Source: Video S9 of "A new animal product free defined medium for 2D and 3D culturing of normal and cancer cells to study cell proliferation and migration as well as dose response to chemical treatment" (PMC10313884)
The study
The authors describe a culture medium with human proteins in place of animal serum and test it with several cell lines in growth, drug dose and migration assays.

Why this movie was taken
It is the drug-treated condition of a spheroid assay. Spheroids of human breast cancer JIMT-1 cells alone (no fibroblasts) were placed on a flat Primaria 6-well plate in the defined medium and given 100 nM paclitaxel. One label-free view, phase holographic microscopy (HoloMonitor M4); no fluorescent marker. The signal is the phase shift of light: thicker parts of cells show, very thin cytoplasm may not. The colour scale is not explained. The spheroid edge was set at the edge of the viewing field. Stated timing: an image every 5 min for 72 h; the file has only about 321 distinct frames, so the interval between movie frames is uncertain. No clock or scale bar is visible in the frames supplied.

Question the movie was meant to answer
What do cells at the edge of a JIMT-1 spheroid do over time in the presence of paclitaxel?

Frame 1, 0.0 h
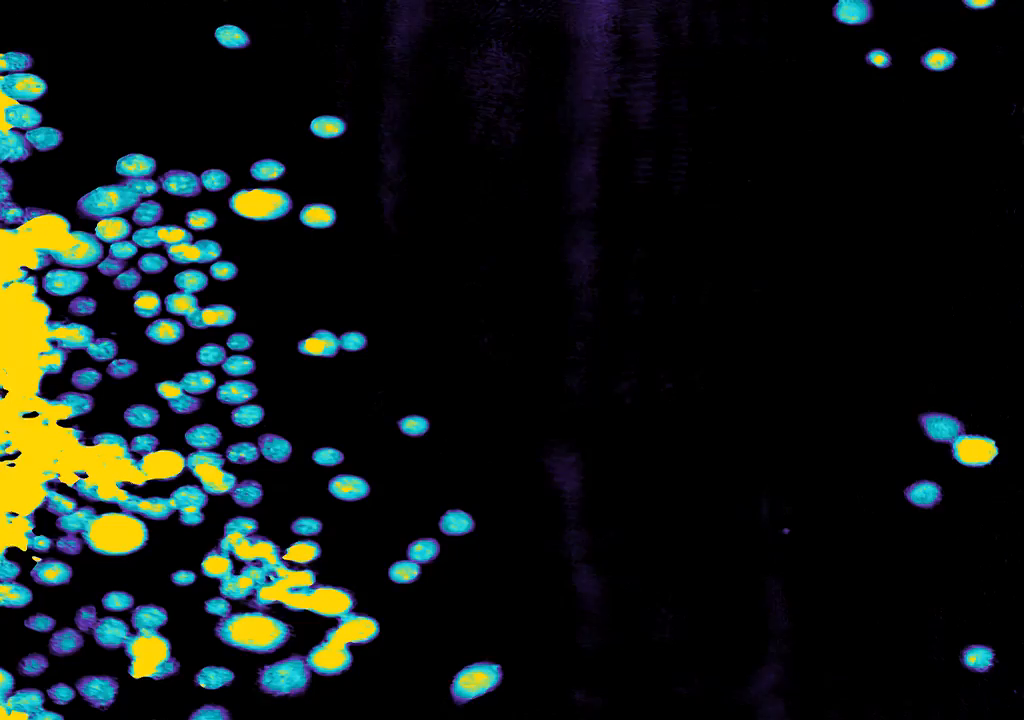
The system is a ball of JIMT-1 cells, an epithelial, HER2-positive breast cancer line, resting on a flat adhesive plastic. Cells within a spheroid are held together by cell-cell junctions. When its edge meets an adhesive surface, outer cells can attach through integrins, spread, crawl out on actin-driven protrusions, and divide. Paclitaxel binds β-tubulin within microtubules and suppresses their dynamics. In other cancer cells, 100 nM is enough to stall mitosis at the spindle checkpoint, after which cells may die or slip out of mitosis with abnormal nuclei. Stabilised microtubules can also impair polarity and crawling. The movie therefore tests whether edge cells can still leave, divide and survive.

At the start, the spheroid margin is so thick that its phase signal saturates, hiding individual cells. Beside it lies a loose halo of separate, compact, round-to-oval cells and small clumps, with a few strays far out on the plastic. Whether these crawled out or were shed during transfer cannot be told from one frame. No broad protrusions are visible, though thin lamellae could escape detection. Some isolated cells are especially thick, including several large ones; they could be mitotic, poorly attached, dying or small aggregates, so none yet proves a drug effect.

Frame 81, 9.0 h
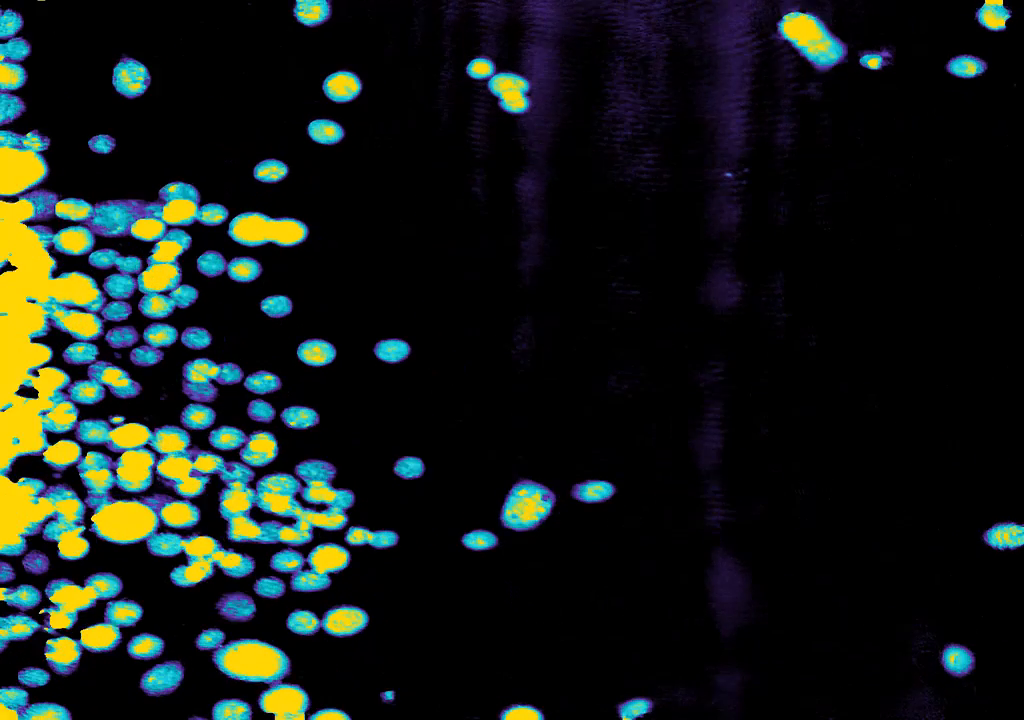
The edge cells are still moving on their own under paclitaxel, so microtubule stabilisation has not stopped crawling so far, and actin and integrin adhesion probably drive it. Cells change neighbours throughout the halo, and the chain-like clump at its outer rim loosens and regroups. The thick spheroid margin first bulges outward by one to two cell widths over about 5 h, then draws back or gives way to separate cells by 9 h, which fits weak cohesion, rocking of the spheroid or outward crawling. The dense halo advances little; only individual cells enter the open plastic. One of them, about twice the usual size, leaves the halo by about 1.4 h, crosses the gap with a pointed end by 3 h, and lingers there while changing outline, as a living, attached cell would.

More halo cells are thick by 9 h, which would fit mitotic arrest, but crowding or loosened attachment could look the same. One oversized body near the margin stays round and thick throughout; another, lower in the halo, thins and thickens again, favouring a live giant cell. I cannot identify a clear division or widespread death.

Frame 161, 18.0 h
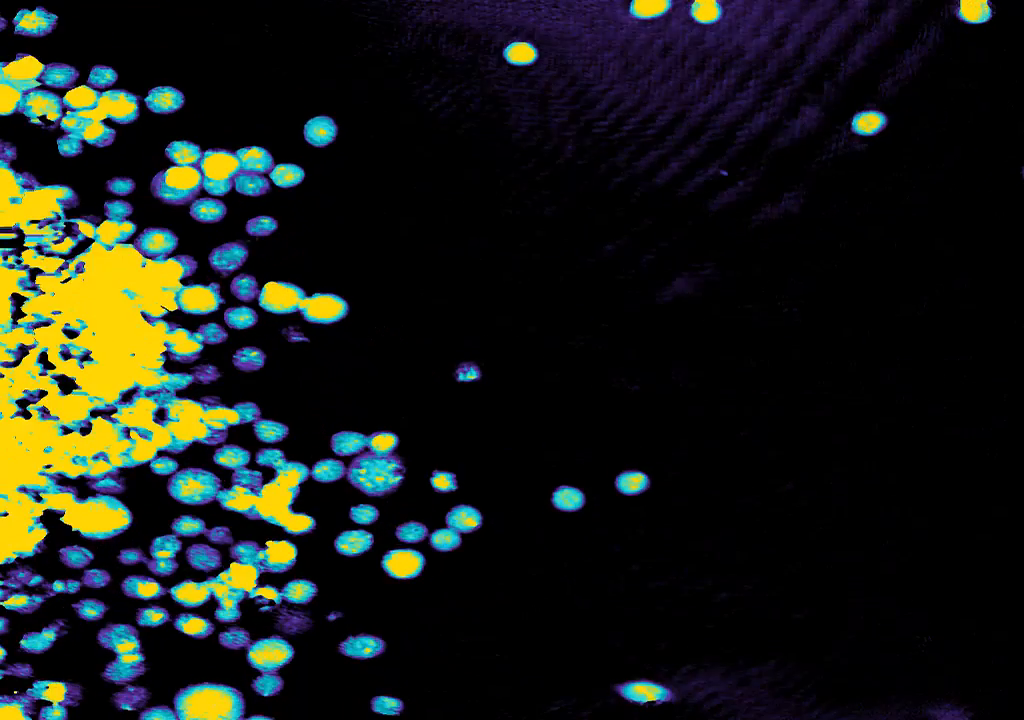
The spheroid's crowded outer layer is pushing outward through its own halo. From about 13 h, and mostly by 16 h, its thick front moves about two cell widths through the middle of the halo, while the large round body below hardly moves, so drift of the whole view cannot explain it. The front looks solid at 18 h, but just before that it is a crowd of cell-sized lumps with ragged gaps, and how much of it looks solid changes abruptly. It may therefore be many loosely joined cells and not a cohesive sheet, with failed phase measurement filling or emptying the gaps. Outward crawling, rolling or sagging of the spheroid, or halo cells joining it could each contribute.

Single cells still crawl, but without steady outward direction. The giant cell from the gap returns to the halo's rim by about 12–15 h, then stays there, broad and mottled. A second such giant appears inside the halo at 12 h, perhaps a thick cell that flattened after mitotic slippage; multiple nuclei would fit, but are not resolved. Two neighbouring cells remain thick and round for all 9 h, compatible with arrest. A few faint, ragged bodies may be dying cells, but death is not widespread.

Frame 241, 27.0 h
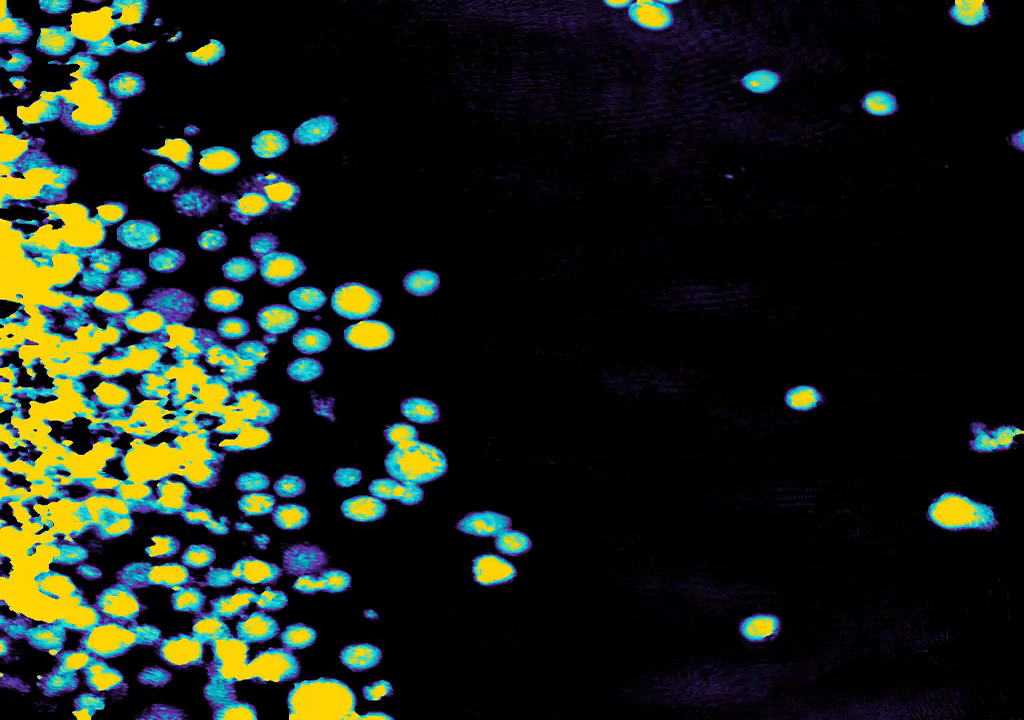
The spheroid's outer cells keep joining the halo as a loose crowd, not as a sheet. Crowded cell-sized lumps fill the inner halo and by 27 h lie farther out, mixed with separate cells, although settling of the spheroid could contribute. A solid-looking front comes and goes during this time, for example around 20.5 h, as phase failure in a thick region would make it, so it does not show cells binding together and then letting go.

Outer cells still crawl, but the halo's rim gains only one or two cell widths. Of the strays, one elongates and moves steadily away while another goes out and turns back, so movement persists with inconsistent direction.

Two adjacent thick, round cells stay together and stay round throughout, swapping from end-to-end to stacked. Prolonged mitotic arrest would fit, but poor spreading would too. The giant at the rim contracts and thickens around 22.5 h, possibly rounding or detaching. One thin rim cell turns ragged from 25.5 h, probably dying. I see no clear division.

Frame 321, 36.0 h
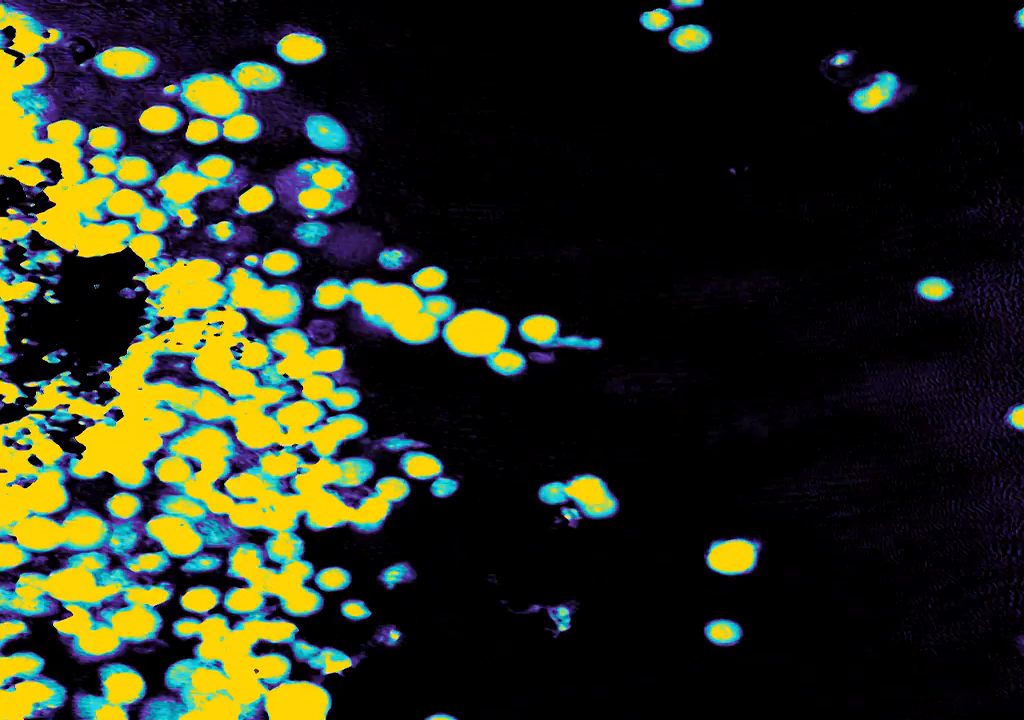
The spheroid's outer cells keep loading the halo, which is now denser and wider. Between about 31.5 and 36 h its middle extends about three cell widths outward, while its lower part gains little. Most halo cells stay compact, so crowding, poor spreading and mitotic arrest remain possible; a raised background may exaggerate the upper halo's thickness at 36 h. With no clear division visible, cells released from the spheroid are the likelier supply. The abrupt dark patch inside it is probably failed phase measurement, not a cavity.

The adjacent round pair persists to at least 33 h, neither dividing nor fragmenting, then becomes untraceable as thick cells gather into an outward chain. This strengthens prolonged arrest without proving it. A broad, thin cell at the upper rim carries two equal, round, thick lumps throughout. Each is nearly as wide as a small whole neighbour, so they may be large nuclei, or two cells lying on it or engulfed by it.

Crawling persists: the large far stray travels back toward the halo while a smaller neighbour barely moves, ruling out whole-field drift. Ragged, ring-like or threaded bodies appear among the strays from 30 h, probably dying cells or their remnants.

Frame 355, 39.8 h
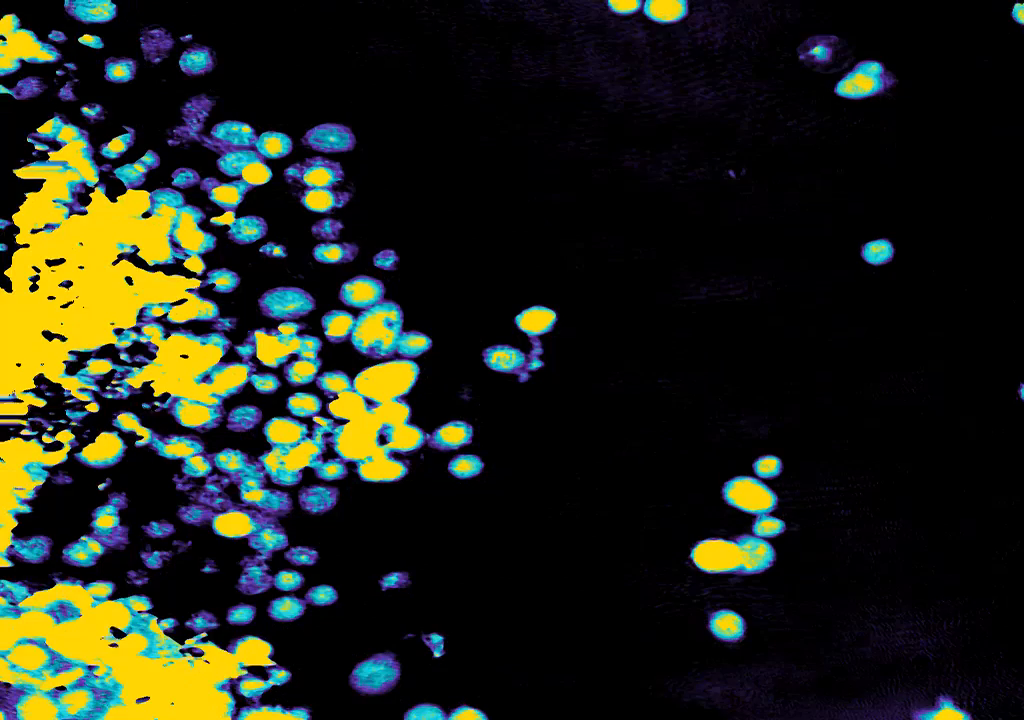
The halo stops widening and its outward chain folds back, so crowding had not become a sustained advance. The chain's large round cell retreats toward the halo, mostly before about 37 h, then joins a thick clump by 39 h. Many halo cells now look thinner and mottled, with gaps between them. A lower phase baseline near the spheroid explains part of this, so I overstated how much thicker the halo had become at 36 h; rounded cells settling or dying could explain the rest.

Crawling persists under paclitaxel. A stray cluster moves outward several cell widths, slowing after about 38 h, while another cell travels inward and meets the large, nearly stationary stray. Contacts therefore still form without common direction.

Near the lower rim, a thick round cell becomes a broad, mottled oval between about 38 and 38.6 h without dividing. This suggests late spreading or, less certainly, mitotic slippage. The two-lumped upper cell keeps both lumps. I see no clear division.

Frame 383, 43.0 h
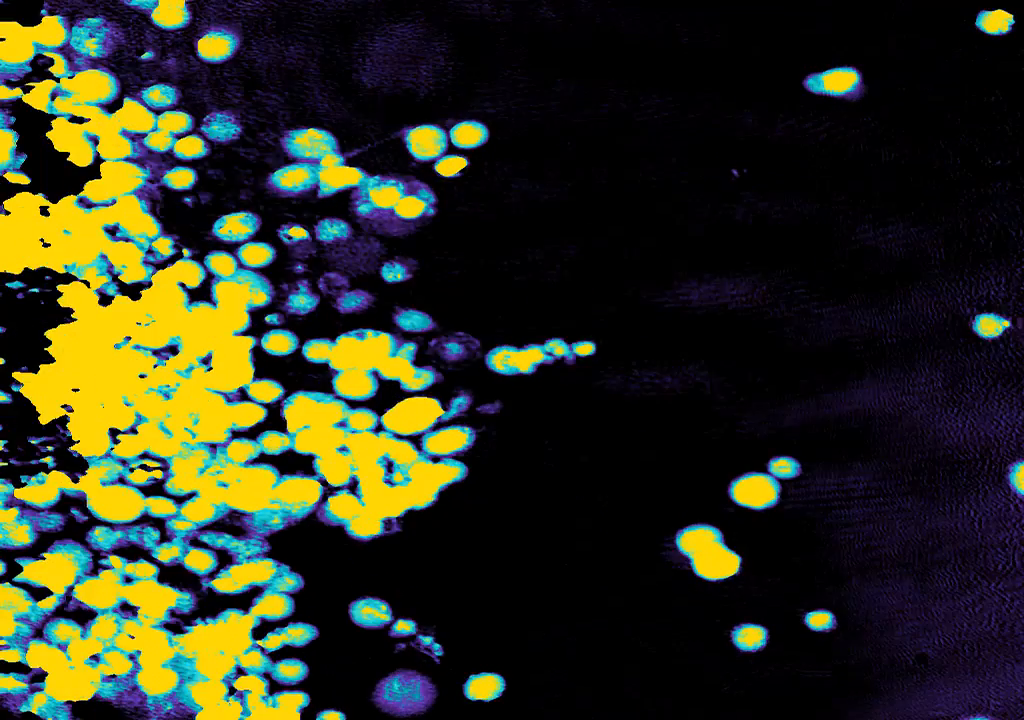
The halo is spreading outward again at its upper rim: a trio of thick cells moves about three cell widths into open plastic, most clearly after 41.4 h. By 43 h a fine thread links this group to a cell behind, probably a retraction fibre or tether. The halo was already thick again by 40.4 h, too soon for widespread death or settling, so its thinness at 39.8 h was mostly a phase-measurement fluctuation.

Adhesion looks weak. A large round stray travels outward until about 41.6 h, parting from a small companion, and is still far out at 42.1 h. By 42.3 h that place is empty and a cell of the same size and thickness sits about five cell widths away, beside the stationary pair, while its other neighbours hardly move. If it is the same cell, this is far too fast for crawling, so a barely attached cell was probably carried there, and some movement I called crawling may be passive drift too.

The pair becomes two equally thick bodies by its thinner member rounding up, not by division. Near the lower rim, the mottled giant flattens into a pale disc, fitting spreading after slippage or swelling before death. The upper cell keeps both lumps as it moves outward. I see no clear division.

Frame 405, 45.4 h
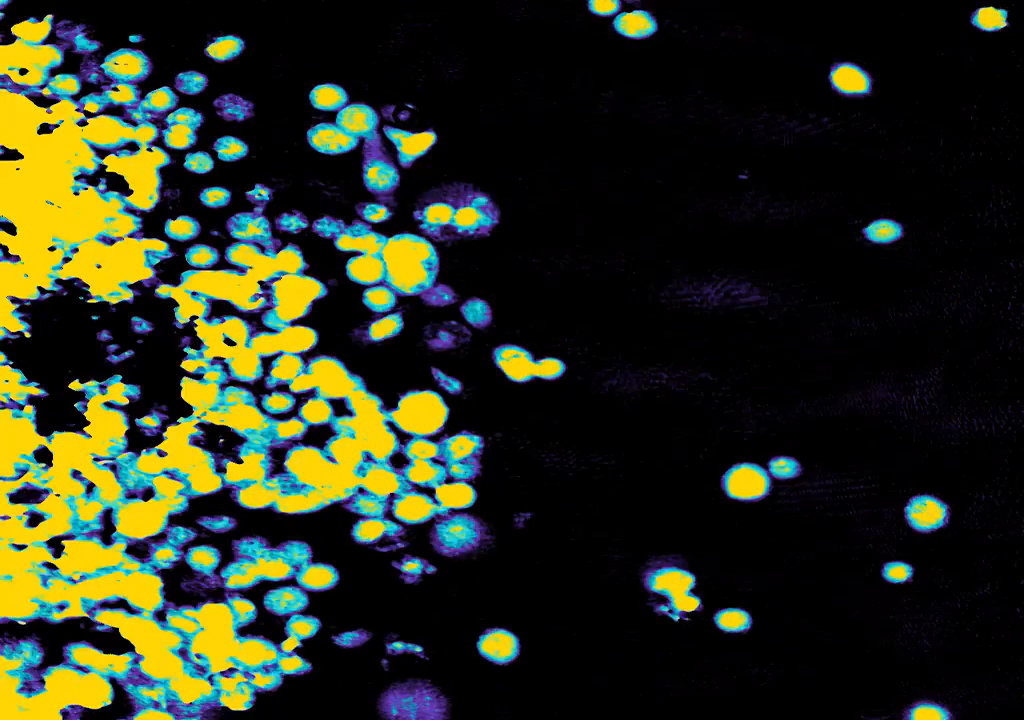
Edge cells still move under paclitaxel, but the outward push at the upper rim does not hold. The thick trio that had entered open plastic backs into the halo, then sits beside newly angular, stretched cells, so my earlier "spreading outward again" was only an excursion. Two far strays travel inward over several cell widths while a smaller one goes in, then reverses outward after about 44.2 h. The large round stray stays nearly still, so no shared flow explains these paths; individual crawling or loose local drift remain possible.

The thick stray pair rotates, turns ragged from 44.2 h and ends as a smaller body with fragments, suggesting that at least one member is dying. Near the halo's outer rim, a thick round cell apparently becomes a mottled disc with a thin skirt between 44.2 and 44.7 h, without dividing, again compatible with slippage. The upper cell carries both lumps along as it shifts outward, favouring nuclei over chance overlap. I see no clear division.

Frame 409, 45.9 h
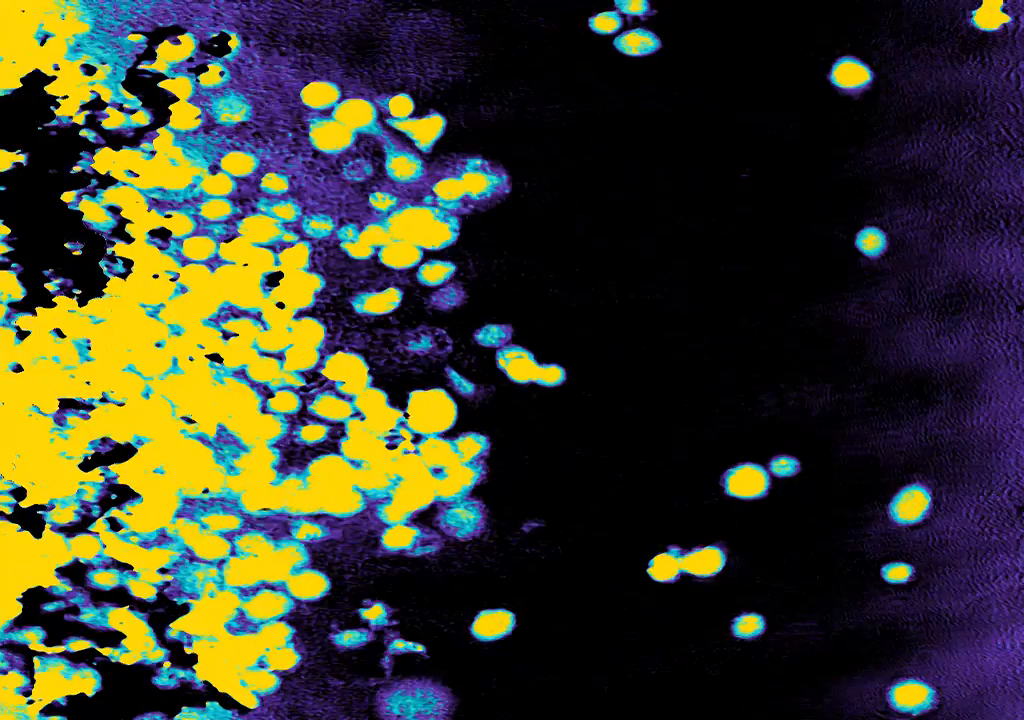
The halo does not advance over this half hour. Its apparent filling-in by 45.8 h comes with a raised phase baseline, so it is not evidence of sudden thickening or rounding.

The edge cells keep shifting individually. At the upper rim, the two-lumped cell and the thick giant beside it both move along the rim by about a cell width, while the trio hardly moves. A cell tethered to the trio pulls outward on a stretched tail, which suggests that crawling works against persistent adhesion. Far strays drift inward, another goes outward, and the large round one stays put, so they still share no direction.

The ragged stray pair lengthens by 45.7 h and resolves into two thick bodies joined by a narrow neck by 45.8 h. This weakens my inference that a member was dying; the earlier appearance was perhaps overlap plus attached debris. The same two cells separating is likelier than division, although a late division cannot be excluded. The pale giant at the lower rim persists, so its flattening has not yet ended in disintegration.

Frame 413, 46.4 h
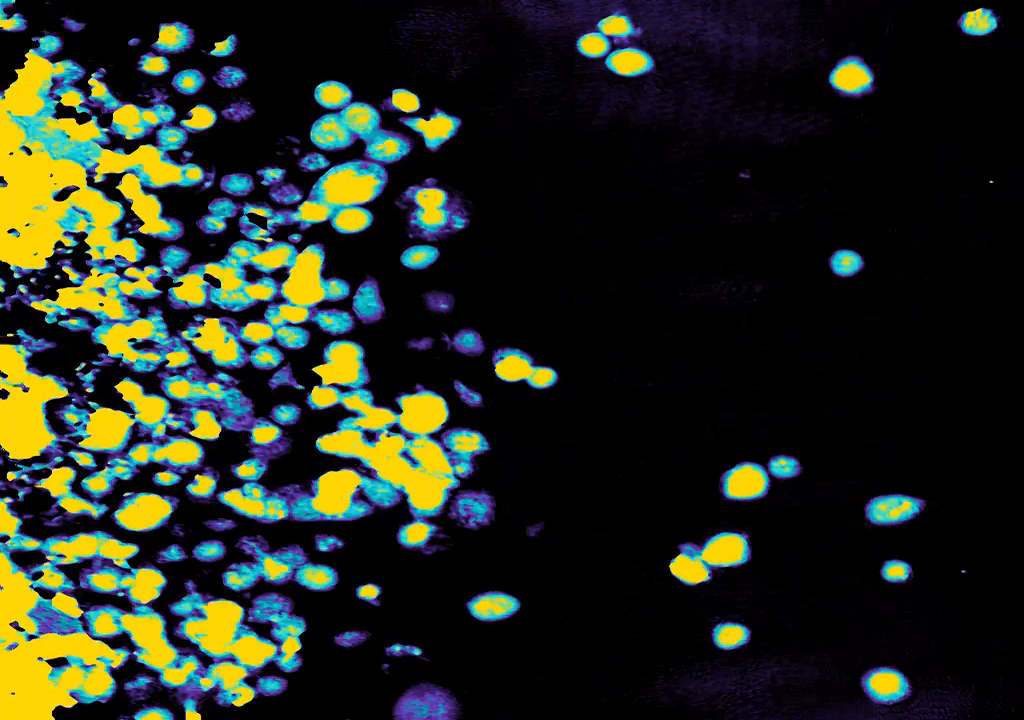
The edge cells rearrange under paclitaxel without advancing. At the upper rim, the thick giant and its smaller companion move about two cell widths inward in two steady steps, while the thick trio hardly moves, so this is not drift of the whole view. The outward-pulling cell turns star-shaped, suggesting several competing adhesions; its tether is no longer visible, but may only be too thin to register.

The two-lumped cell turns its lumps from side by side to end-to-end inside the same thin body, so they belong to it, as two nuclei or two engulfed cells would. The stray pair stays in contact and moves slightly outward, so it was not separating as I suggested. Several strays drift inward, while the large round one barely moves.

The halo's sudden thinning follows a falling phase baseline, not mass flattening or death. Many cells now look moderate and mottled, so widespread mitotic arrest is less supported than I implied; the large round cell near the halo's outer rim stays thick. I see no clear division.

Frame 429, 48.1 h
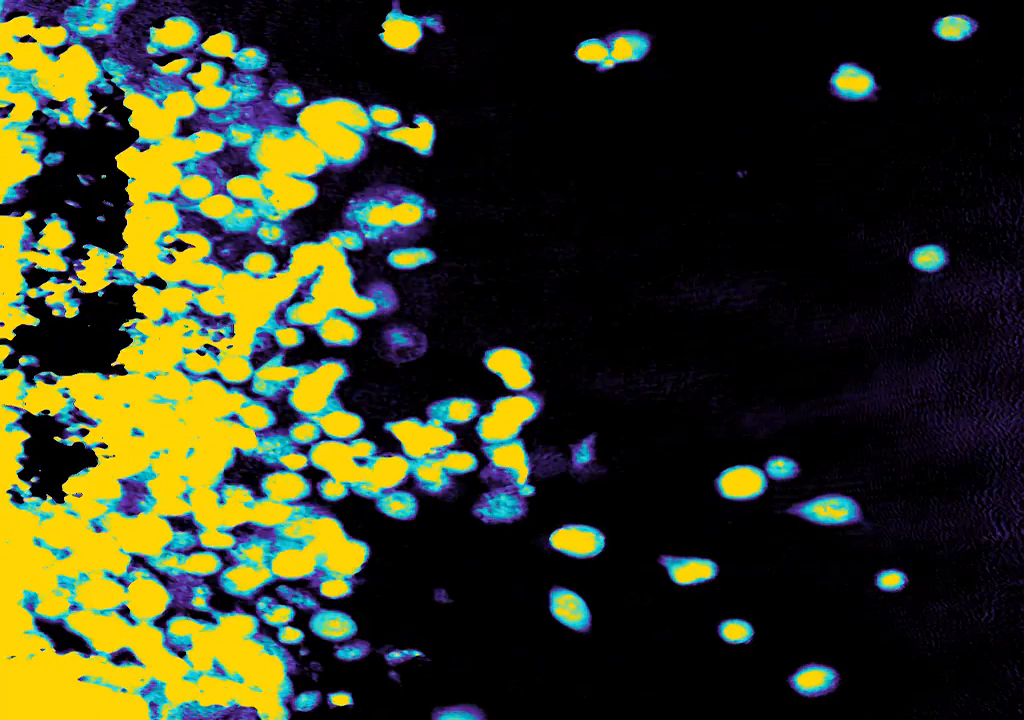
Paclitaxel-treated edge cells both leave each other and regroup, still with little net escape. The thick stray pair comes apart after all, correcting my last note: its rounder member moves steadily inward from about 46.7 h while the other lags and becomes pointed, probably pulling against its adhesions. An oval cell moves outward to meet the first, two far strays travel inward, one with a tapered tip in front, and another goes outward after 47.2 h. The large round stray stays put, so individual crawling fits better than flow.

In the halo's middle, a chain of thick cells pushes out one or two cell widths until it reaches a nearly stationary rim pair. At the upper rim, the giant joins the thick group instead, and the two-lumped cell shifts inward, turning its lumps side by side, again keeping both within one thin body.

One of three clustered far strays appears to shrink into a fragment, perhaps dying. The sudden thickening and sharp-edged voids at 48.1 h are mainly phase failure. I see no clear division.

